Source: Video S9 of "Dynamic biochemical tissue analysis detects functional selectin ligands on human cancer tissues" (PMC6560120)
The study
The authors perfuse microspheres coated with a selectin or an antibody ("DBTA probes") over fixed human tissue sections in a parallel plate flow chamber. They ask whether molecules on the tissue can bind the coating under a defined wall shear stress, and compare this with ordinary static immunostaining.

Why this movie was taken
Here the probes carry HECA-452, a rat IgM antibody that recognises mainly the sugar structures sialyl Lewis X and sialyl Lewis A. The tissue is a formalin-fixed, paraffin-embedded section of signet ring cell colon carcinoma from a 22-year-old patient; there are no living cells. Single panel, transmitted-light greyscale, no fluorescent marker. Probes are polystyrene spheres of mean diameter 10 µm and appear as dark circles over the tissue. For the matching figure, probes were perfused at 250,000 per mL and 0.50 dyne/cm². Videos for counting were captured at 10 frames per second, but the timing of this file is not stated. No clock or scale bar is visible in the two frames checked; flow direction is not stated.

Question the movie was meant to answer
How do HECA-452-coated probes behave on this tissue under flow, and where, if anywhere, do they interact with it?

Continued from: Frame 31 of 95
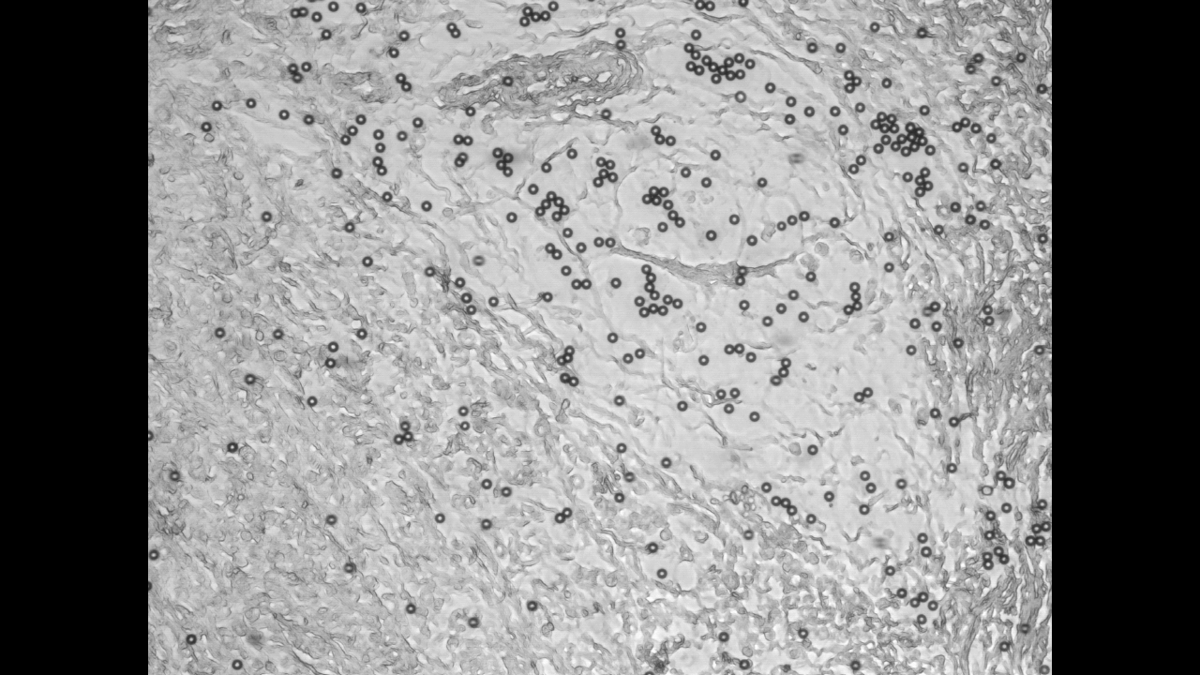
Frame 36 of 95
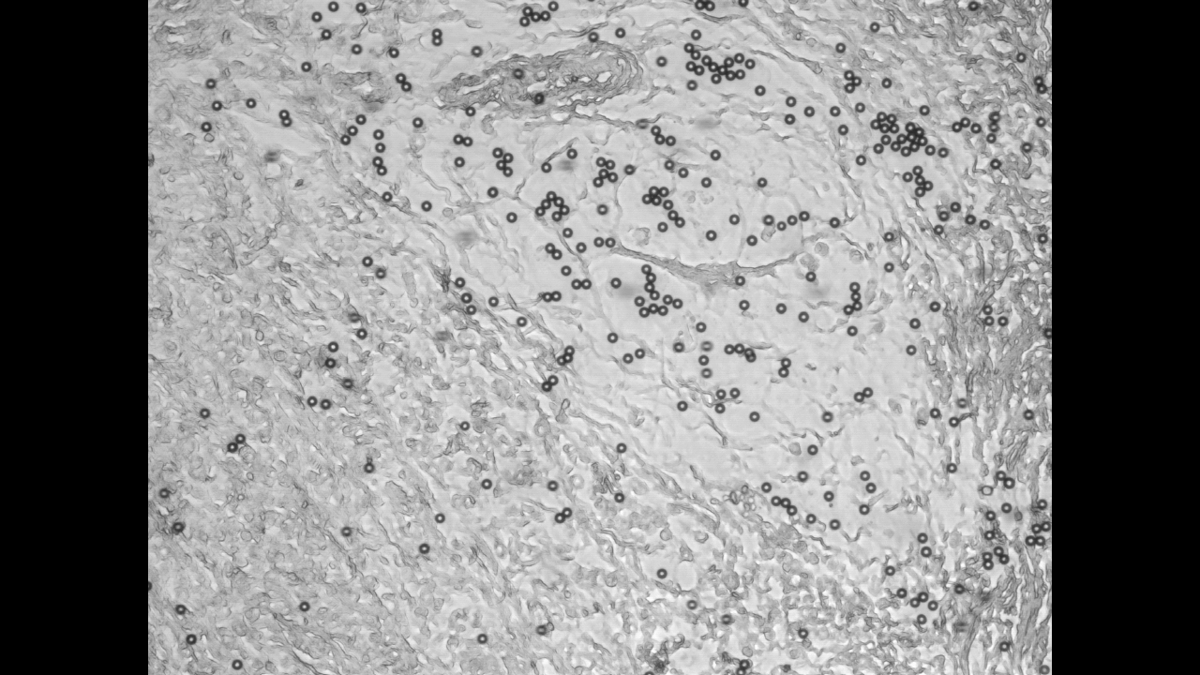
The cellular tissue confirms that the three-probe group was a chance meeting, not shared capture. One frame later its members are strung out, having covered roughly 4.5, 5 and 6 diameters, and they soon leave the area. Individual probes there stay put while free ones briefly appear beside them, so retention remains sparse and local.

At the mucin border, apparently the same touching pair pivots again and advances about two more diameters while staying together. This repeated turning suggests alternating antibody-sugar attachments, with one probe anchoring while the other swings, and strengthens the case for some adhesion between these two. Rough tissue could also turn them.

The mucin-like region holds its main clusters. Below the strand, one probe creeps about 0.9 diameters over five frames beside two fixed neighbours, while a probe touching another held group leaves within one frame. Weak or changing bonds still coexist with firm capture, without clear evidence that captured coverage is growing.

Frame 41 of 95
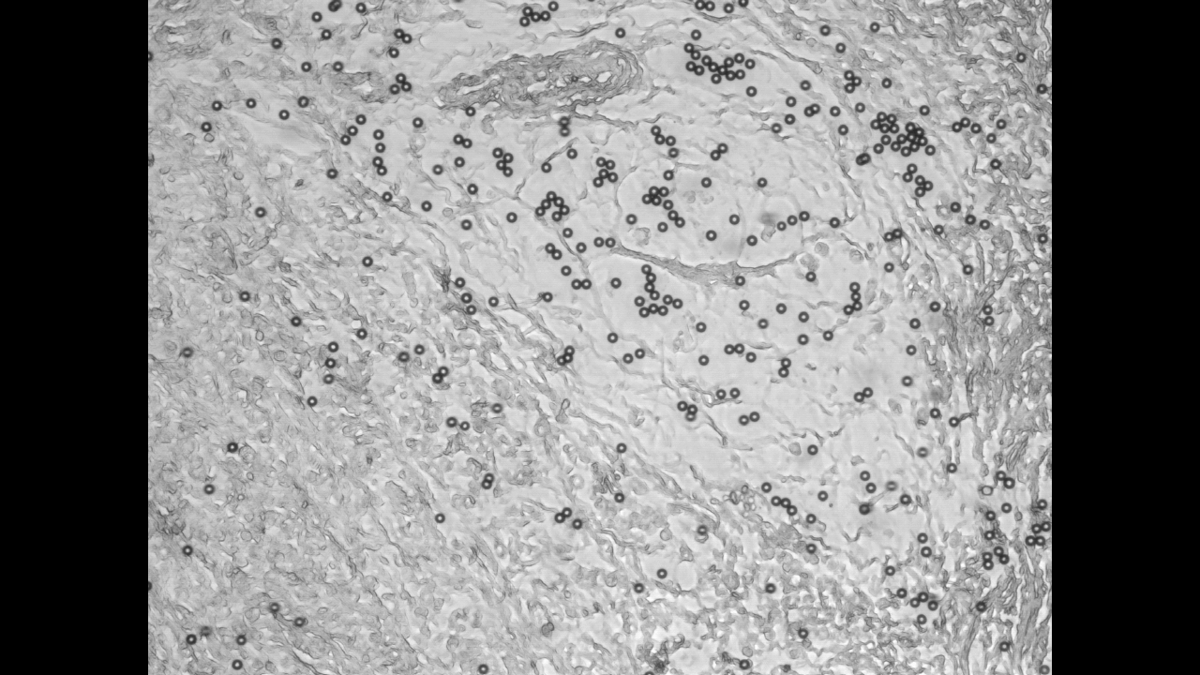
The mucin border loses its slowly moving pair, apparently the one that pivoted earlier, and the cellular tissue does not recapture it. The pair creeps less than a diameter per frame for two frames, advances about two, then travels about four and a half per frame, still together. Its remaining tethers probably failed. A faster probe overlaps it just before this acceleration, then continues at seven to eight diameters per frame; a collision may have helped, or weaker grip past the border may suffice.

The two probes stay joined throughout, which strengthens the case for adhesion between them. They also keep turning while travelling quickly, so the earlier pivots were not by themselves evidence of alternating tissue bonds; uneven flow or surface contact could rotate them.

The mucin-like region retains its main clusters, and one probe above the strand creeps about 0.9 diameters over the interval. Scattered held probes on the cellular tissue also persist, so firm capture remains largely unchanged.

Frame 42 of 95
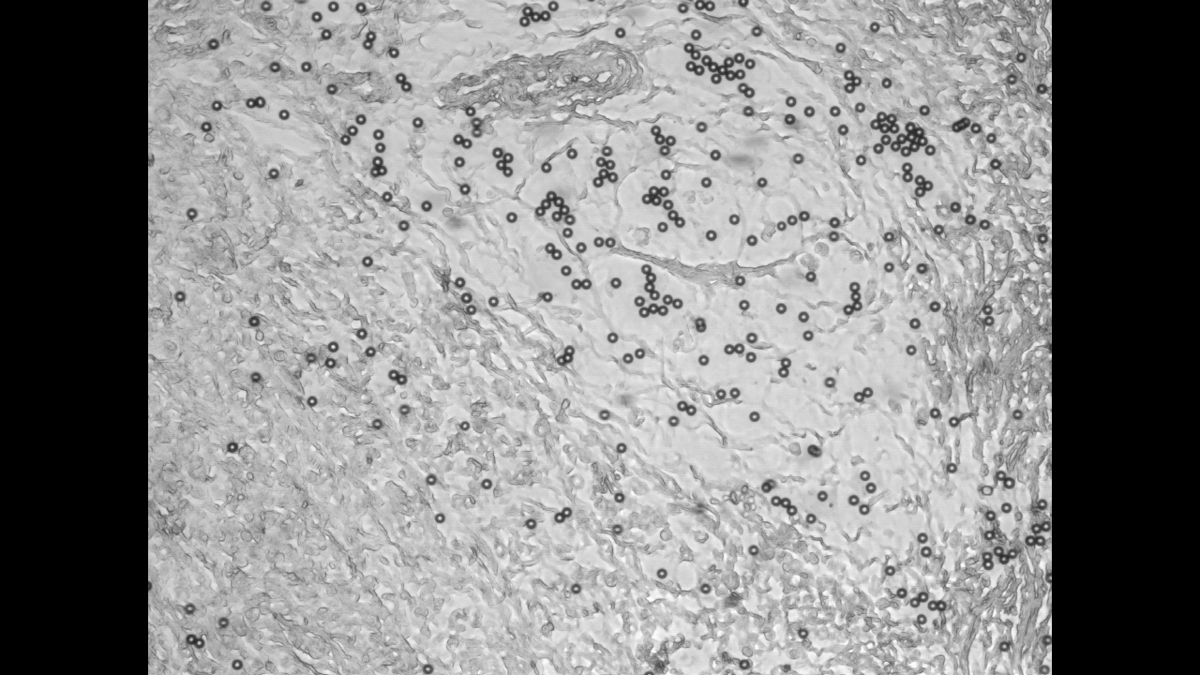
The cellular tissue still does not recapture the touching pair released from the mucin border. The two probes travel another four to five diameters while turning again, which supports adhesion between them and makes rotation in the flow sufficient to explain their turning.

Near them, three probes aligned like a captured row prove to be a mixture: one is gone a frame later while the other two stay fixed, so grouping alone again overstates capture. Beside the mucin-like region, a held trio likewise loses one member, which apparently continues at about six diameters per frame without shifting its partners. Two other probes now touch held groups, but both probably arrived at a similar speed, and one frame cannot show whether they bind.

Blurred dark patches over the tissue are probably probes high above it, too far for HECA-452 to reach the sugars. Close to the surface, one probe creeps about 0.8 diameters, while the main mucin clusters hold.

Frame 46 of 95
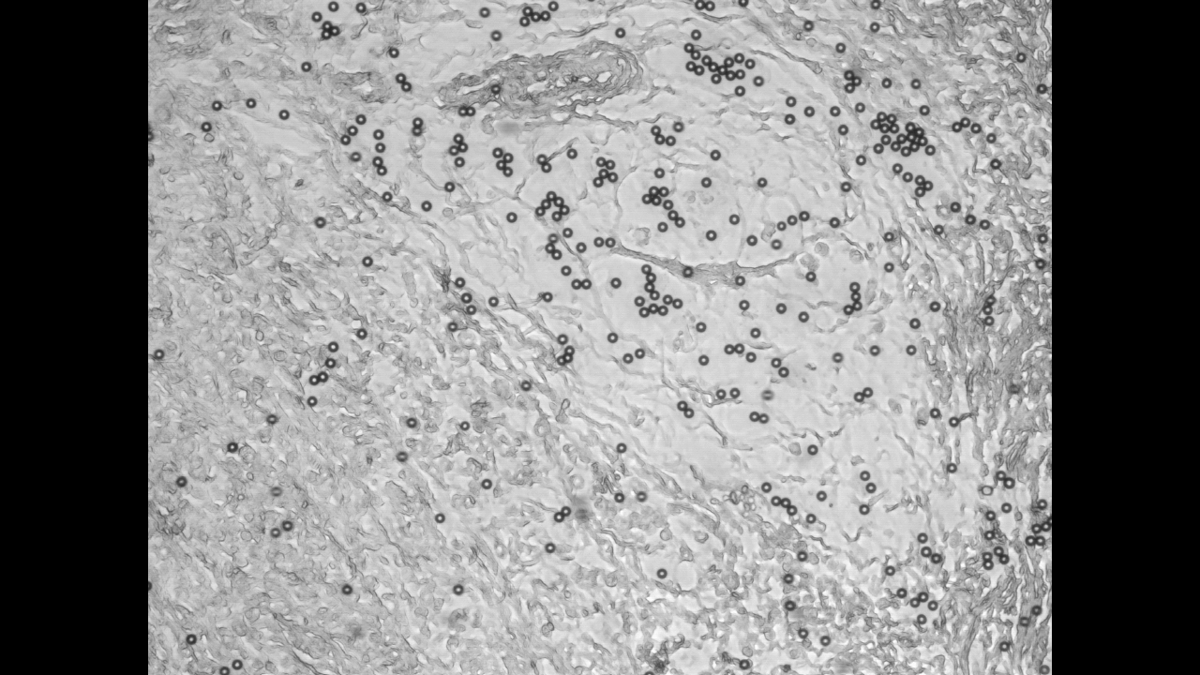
The cellular tissue now brakes the touching pair that escaped from the mucin border. Its step falls from about four diameters to roughly 1.5 in each of the next three frames as it passes close to two held probes. It still turns and moves, so this is braking, not arrest. New antibody-sugar bonds, probably in a local ligand patch, would fit; rough tissue or shielding by the held probes could also slow it.

Another touching pair crosses from the mucin-like region over the neighbouring cellular tissue at about 8.5 diameters per frame, neither braking nor separating. Pairing therefore does not ensure engagement; this pair probably rides higher.

Within the mucin-like region, a probe that had rested beside a held neighbour since the first frame suddenly yields. It swings about one diameter toward the neighbour's downstream side, mostly within a single frame, then almost stops while the neighbour stays put. The tissue contacts or the contact between the two probably gave way in part, then held again. A lone probe there slows from about 0.8 to 0.5 to 0.1 diameters per frame, then creeps on by about 0.3, so grip fluctuates while the main clusters hold.

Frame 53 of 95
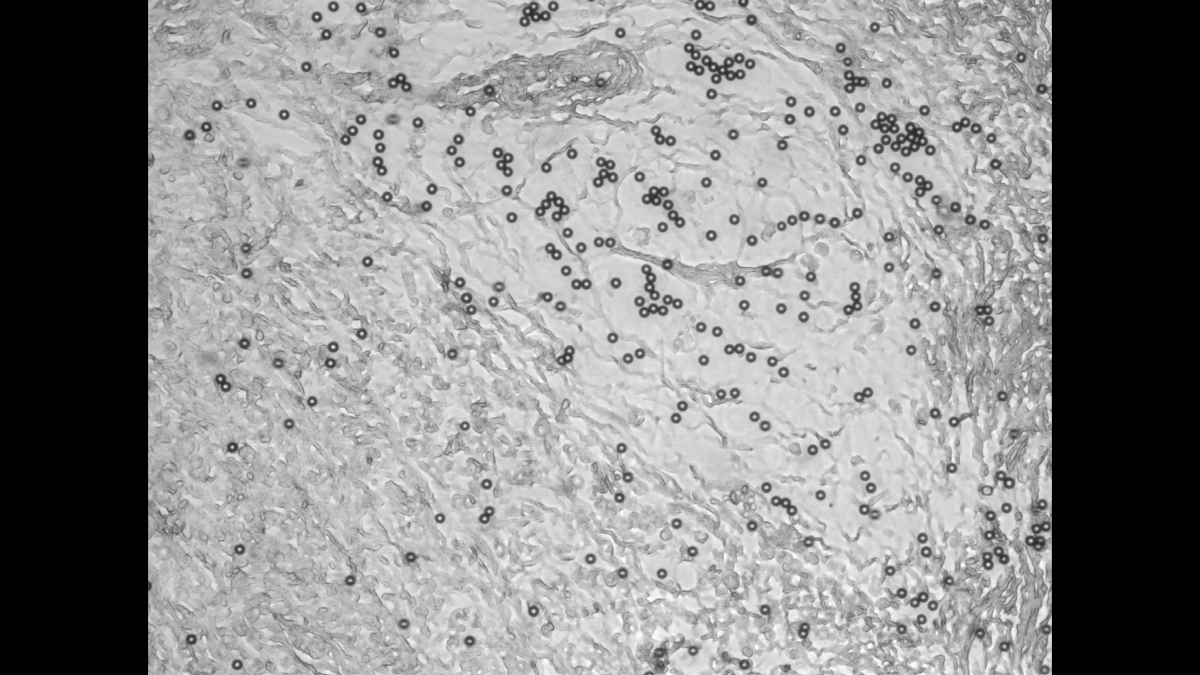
The cellular tissue now releases a touching pair it had held since the first frame. The pair, just beyond the mucin border, stays almost fixed at first, tilts and shifts by less than half a diameter, then travels one to two diameters per frame and finally about four. Drag probably turned the pair until its last antibody-sugar bonds failed together, though it could equally have rolled off rough tissue. Holding for dozens of frames and then leaving within a few suggests that one lost bond loads the rest. The pair braked earlier creeps, escapes at roughly 2.5 to 3 diameters per frame, then takes a step of under one diameter. That braking was therefore a pause, and its grip seems to come from scattered patches.

In the mucin-like region, the probe that had swung around a held neighbour is caught again. It creeps only about 0.4 diameters in four frames, then stops, with its neighbour unmoved, so a partly broken contact can settle into a new hold. Weak turnover of tissue bonds or an uneven surface could explain this. The ten-member cluster below the strand keeps every member in place, so firm retention persists under the same flow.

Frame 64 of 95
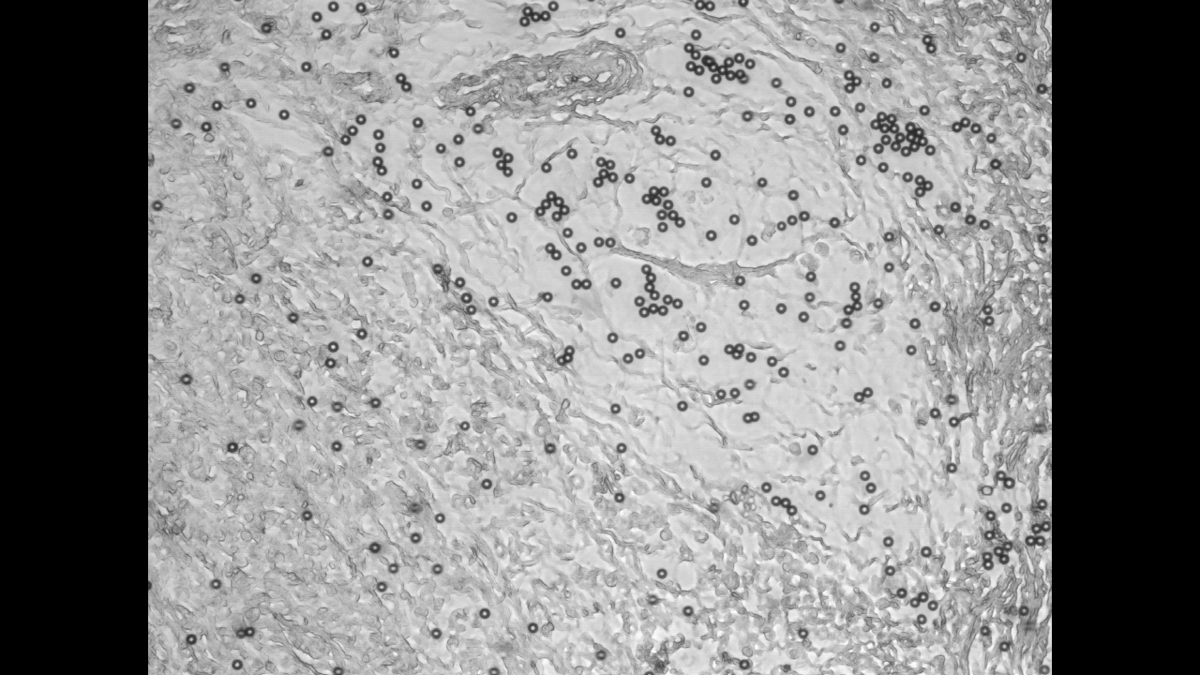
The cellular tissue fails to keep either touching pair, although its isolated held probes resist the same flow. The pair farther downstream lurches, covering about 0.3, then 1.5, almost nothing, then about 1.5 diameters in successive frames, before flow carries it out of view. Such stop-and-go travel suggests brief grips on scattered patches of ligand, or snagging on relief. The pair just released near the mucin border crosses at about 4.5, 3, 4 and finally 6 diameters per frame, turning but still joined. Its passing slowdown probably reflects brief surface contact or a change in height, not durable antibody-sugar bonds.

Another apparent pair proves accidental: one probe overtakes another there, each holding its own speed of about 7 and 5.3 diameters per frame.

The mucin-like region loses loosely held or passing members from its margins, with a row of six above the strand reduced to four, while the ten-member cluster below it remains intact. One probe upstream of the nearest cluster has crept only about 0.9 diameters over the interval. Stable and slowly yielding contacts therefore persist, without clear evidence of net accumulation.

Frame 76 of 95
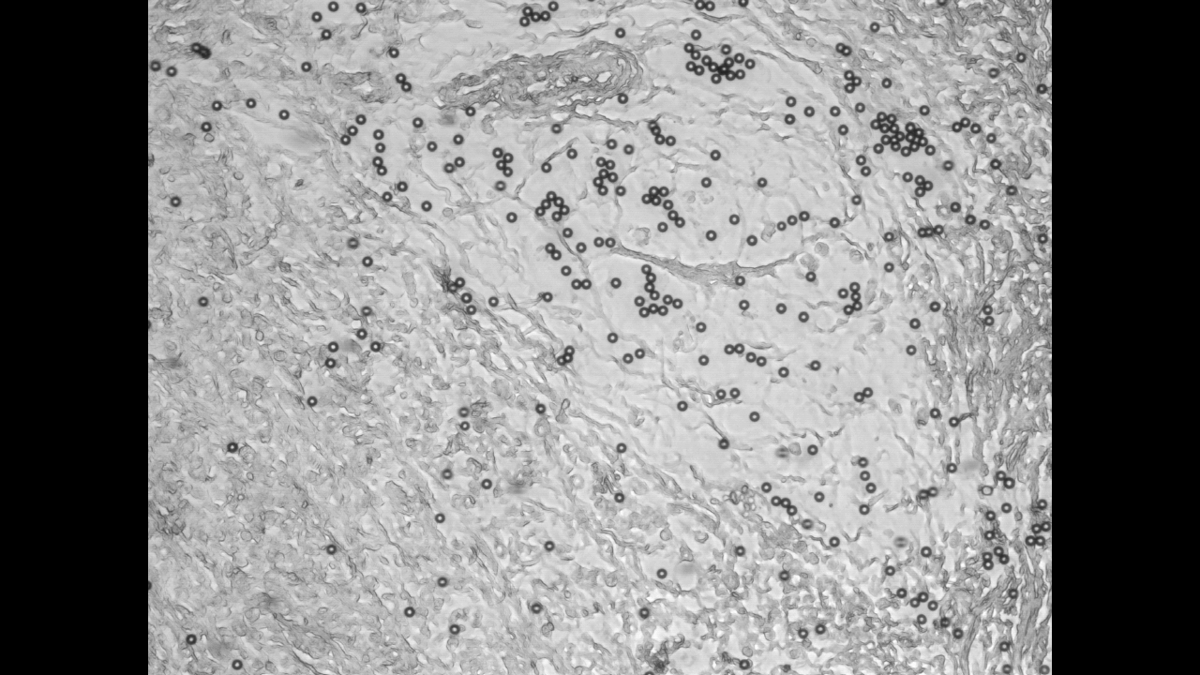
The mucin-like region now shows how a creeping probe can become part of a cluster. Upstream of one held group, apparently the probe seen creeping earlier advances about 0.2 diameters per frame, speeds up to roughly 0.6, then slows and barely moves over the last four frames, close beside the group's downstream edge. Weak antibody-sugar bonds probably turned over along its path until it met denser ligand or formed more contacts. Obstruction by its neighbours could also have stopped it, and four frames do not prove lasting capture.

Grip can also start to yield. Below the strand, one probe stays almost still for about eight frames, then creeps nearly a diameter toward a held neighbour. Nearby, a trio loses one member without the other two shifting.

The ten-member cluster and most other clusters stay in place, as do roughly a dozen isolated probes on the cellular tissue, while nearby passing probes are replaced. Capture therefore changes mainly at its weakly held margin, with at most slight local gain.

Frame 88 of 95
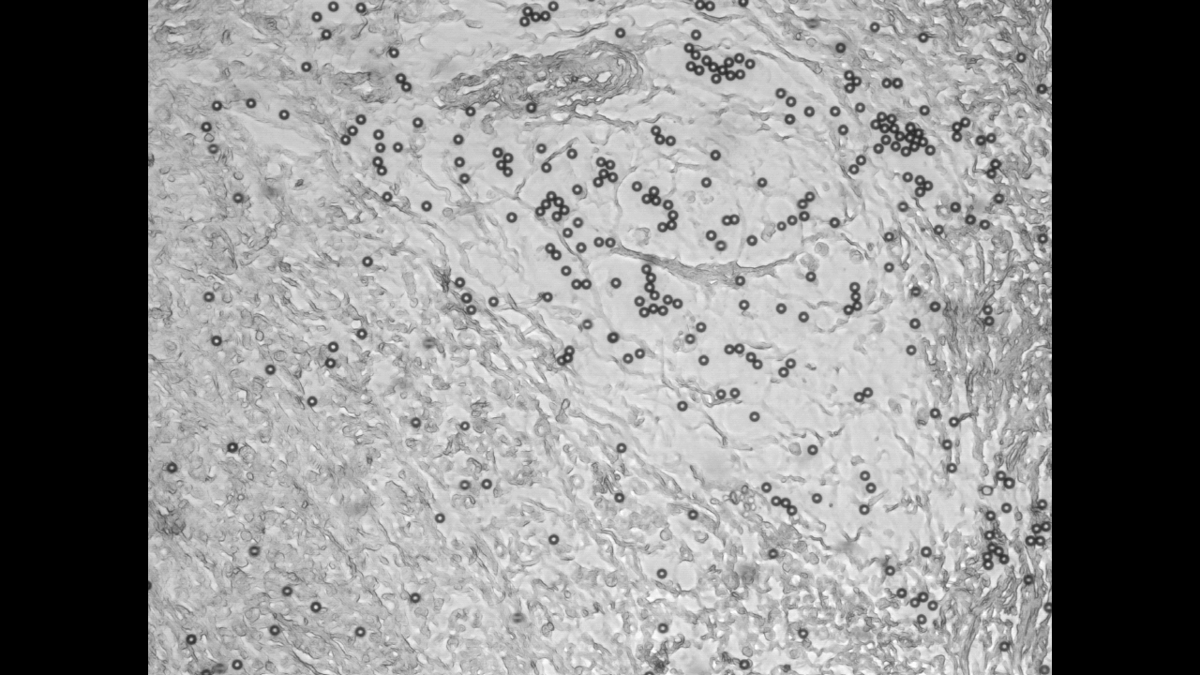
The cellular tissue now lets go of a creeping probe by degrees. At the upstream edge of a held trio, this probe advances about 0.2 to 0.5, then 1 diameter per frame, slips past a neighbour, and continues at about 1.5 to 3, still slower than nearby free probes. The trio never shifts. Each antibody-sugar bond lost would load the remaining ones more heavily, so accelerating release fits; rolling off rough tissue would too.

Near the mucin border, another probe stays in slow contact throughout. It moves only about 0.1 diameters per frame while others pass over it, quickens to about 0.7, then slows to 0.3 as it approaches a held column. Patchy ligand probably sets this rhythm, although slowing near the column could also be shielding.

Above the strand, the probe that had seemed to join a group slips out after a pause of about eight frames, moves some 2.5 diameters, and stops again beside a tissue strand, leaving the group's five fixed members. Its capture was therefore one stop in a series. In the next cluster upstream, a member held since the first frame pivots around its neighbour and creeps away, and another begins to shift. Even firm holds can yield, while the ten-member cluster and the scattered held probes persist.

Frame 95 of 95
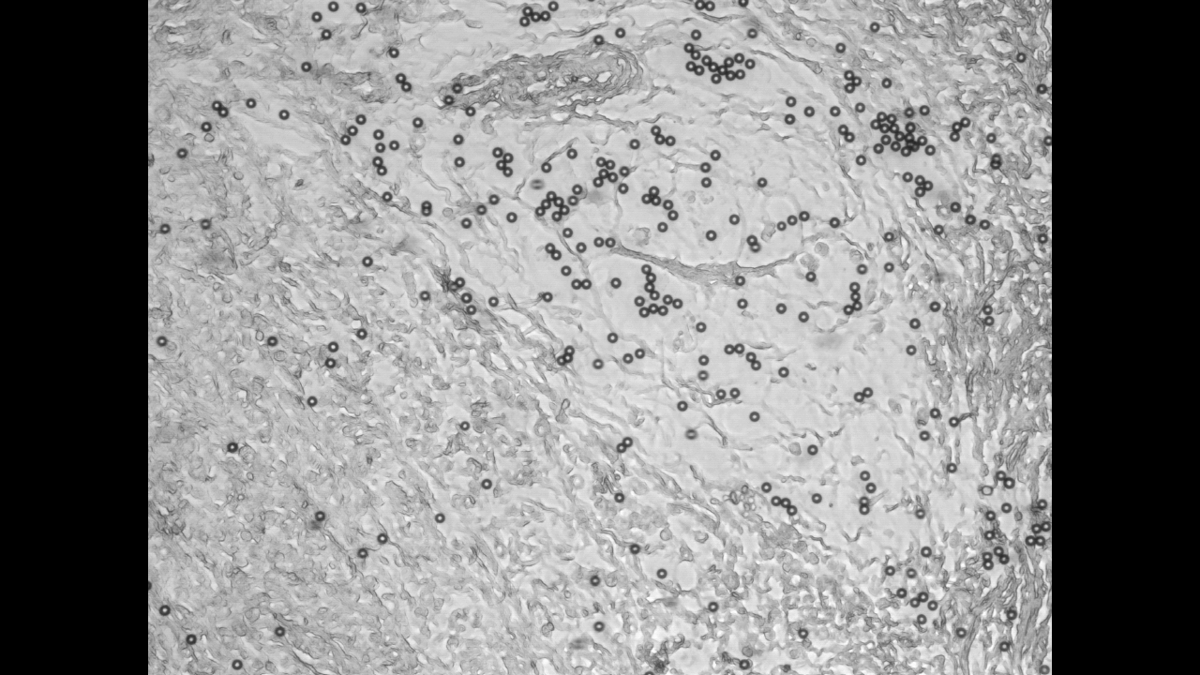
The mucin-like region ends the movie as the main site of retention, although even its old captures can fail. The ten-member cluster below the strand keeps every member. A group above the strand has lost two that had been in place since the first frame: one leaves during these frames, while the other, already detached, creeps farther downstream. The other six do not visibly shift, so each probe probably depends mainly on its own contacts with the tissue.

Grip still varies nearby: the probe approaching the column at the mucin border has almost stalled, covering only about 0.4 diameters in seven frames. More antibody-sugar bonds would explain this, as would shielding by the column. On the cellular tissue, the probe just released near a held trio brakes to about 0.1 diameter per frame, then moves on.

About 177 probes held at the start become 176 at the end, so capture is balanced, densest over the mucin-like region and parts of the stroma. In the study's companion movie, human-IgG probes over the same tissue field leave the mucin-like region nearly bare but hold about as many on the cellular tissue. HECA-452 is therefore probably what holds probes on the mucin, whereas the cellular catch may be mostly nonspecific.

